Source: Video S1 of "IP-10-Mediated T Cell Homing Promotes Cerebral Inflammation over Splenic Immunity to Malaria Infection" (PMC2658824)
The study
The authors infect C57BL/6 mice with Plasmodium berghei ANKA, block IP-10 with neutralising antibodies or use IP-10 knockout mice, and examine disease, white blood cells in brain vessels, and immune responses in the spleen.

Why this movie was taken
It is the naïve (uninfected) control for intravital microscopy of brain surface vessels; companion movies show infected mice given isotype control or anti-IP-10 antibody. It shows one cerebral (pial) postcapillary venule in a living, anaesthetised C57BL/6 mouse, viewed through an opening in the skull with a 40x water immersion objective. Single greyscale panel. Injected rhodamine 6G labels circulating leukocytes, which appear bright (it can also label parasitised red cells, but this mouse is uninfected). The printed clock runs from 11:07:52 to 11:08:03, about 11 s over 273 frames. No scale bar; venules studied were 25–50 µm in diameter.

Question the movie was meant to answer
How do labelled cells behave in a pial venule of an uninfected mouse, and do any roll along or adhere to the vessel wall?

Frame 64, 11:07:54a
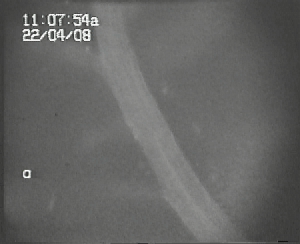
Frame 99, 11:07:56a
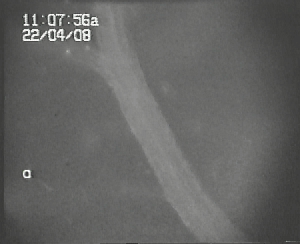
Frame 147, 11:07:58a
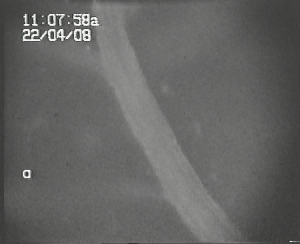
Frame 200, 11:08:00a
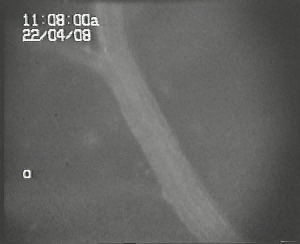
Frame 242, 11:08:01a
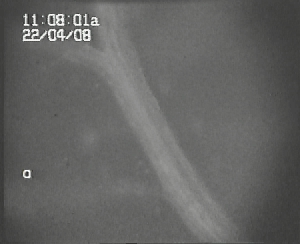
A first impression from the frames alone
One small wall site repeatedly catches labelled bodies, ending with a hold still in place at the last frame. Seen: a spot lights up at nearly the same wall position around frames 64, 94, 171-187 and 249-273, while streaks pass beside it. The last hold is brightest and lasts about 1.1 s with almost no net slip. Other nearby stretches of this wall do not show such repeats. Known: a non-adhesive resting endothelium should not favour one site, whereas vessel mouths create low-shear pockets. Inference: this is a focal hotspot, either the mouth of a small feeder (a faint arc reaches this stretch at frame 63 and a thin line near 11:08:01) or a local patch of adhesive endothelium. If such sites exist before infection, they could seed later leukocyte accumulation. The body is about 2-4 µm, so a platelet or a partly focused leukocyte is possible.

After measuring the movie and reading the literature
Small bodies pause briefly on healthy vein wall
In one healthy mouse, a few tiny dye-labelled bodies pause for up to about a second on one wall of a brain surface vein, at more than one place, one of them exactly where a side vessel joins, but 11 seconds of film cannot show that any spot is specially sticky.

This film shows an uninfected pial venule with fast flow. Most labelled bodies pass as streaks; a few stop on the left wall. After registration on static tissue, the reported stops midway along the trunk are recovered: a marginal one at frames 60-66, moderate ones at 89-96 and 168-190, a flash at 119, and a bright one from 245 to the end, about 1.2 s. Only the last is unambiguous: a small body appears within three frames on an empty stretch. The others spread over nine pixels on a dim, shifting bump and may be one creeping body or a structure changing focus.

The site is not unique. An equally bright stop of about 1 s occurs at the lower tributary's mouth, two short stops share a place between them, and another lies lower in the trunk. Clustering at the first site reaches P about 0.01 for one window (4 of 7 events) but not for narrower ones or for bright events alone.

The first reader guessed a feeder. A defocused capillary does curve towards the wall just upstream, with bodies travelling along it. But the test that the junction idea needs came out against it: with openings located from the tissue alone, the bright hold is 18 pixels downstream, and stops are not significantly closer to openings than random ones (P=0.11 to 0.30). Feeder arrivals do not predict stops (2 of 5, P=0.31). One stop, at the tributary, is traced to a body that came down that vessel. So a flow pocket is reasonable there and unproven at the first site. Adhesive patches cannot be tested without markers or blockade.

The bodies are about 3 pixels wide against 6-7 for spots in the infected movies. Platelets are plausible, but focus and magnification are uncontrolled. Fixed bright cells in those movies come from other mice, so nothing supports the idea that resting sites seed later accumulation.

The paper says naive rolling and adhesion are rare and plots near-zero adhesion. A 1 s pause would not meet the 30 s rule used in a comparable study. Arrest at capillary-venule transitions is known in inflamed pial vessels. What is left is a small, single-vessel observation of brief pauses in a resting venule, with cause and cell type open. Minutes of recording with platelet and leukocyte labels and depth stacks would settle it.

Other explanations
1. Local adhesive patch, ~0.15. For: sharp stop beside fast streaks, 4 stops within 9 px. Against: 3 of 4 weak, other sites stop bodies too. Needed tests (marker, blockade) cannot be run.
2. Persistent dim structure or one slowly creeping body changing focus, ~0.4 for the weak and moderate A events, <0.05 for the last hold. For: 15-frame averages show a bump in frames ~76-135 and 166-210, with peak position drifting s=72 to 78 over 82-121. Against for the last hold: signal 1-2 at frames 242-244, 38 by 247.
3. Body rising into focus from the deeper feeder, ~0.3 for the last hold. For: appears in place over 3 frames. Against: B rises equally fast (camera lag), and the opening is 18 px upstream.
4. Chance clustering, ~0.35. For: few, non-independent events, post hoc windows, only bright holds not clustered. Against: P~0.01 for one window.
5. Platelet or small aggregate rather than leukocyte, ~0.5. For: FWHM 2.8-3.2 px (~2-5 um) against medians 6.1 (779 blobs, S2) and 7.0 px (151, S3), scaled. Against: blobs there include defocused and repeated cells, equal magnification is assumed, and a capillary body in this movie is also small (3.4 px).

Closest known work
Nearest: PMC6008471 (opened): in inflamed mouse pial vessels leukocytes arrest preferentially after expansions, including capillary to post-capillary venule transitions. Same: vessel type and geometry. Differs: inflamed, stable arrest. Left as new: only that 1 bright ~1 s pause (B) sits at a mouth in a naive venule; the location effect is not significant here.
PMC3610295 (opened): baseline rolling 8.1/100 um/min in normal mouse pial venules, no other interactions; adherent means >30 s, so 1 s pauses would not count. No site mapping in passages read.
PMC3118350 (opened): leukocyte and platelet adherence in pial venules of uninfected and infected mice; no site analysis in passages read.
PMC4256476 (opened): virtually no arrested leukocytes in uninfected cortex.

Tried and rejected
Drift; uneven wall focus; unique hotspot; arrivals timed to stops (P=0.31); stops nearer mouths than chance (P=0.11, 0.11, 0.30), which withdraws my earlier claim that both bright pauses sit at confluences; the post hoc P=0.026 for mouth zones is not used because the zones were drawn after seeing the holds. An S3 reading at wrong coordinates was redone. Detections at (100,23-41) in a check are clock digits.

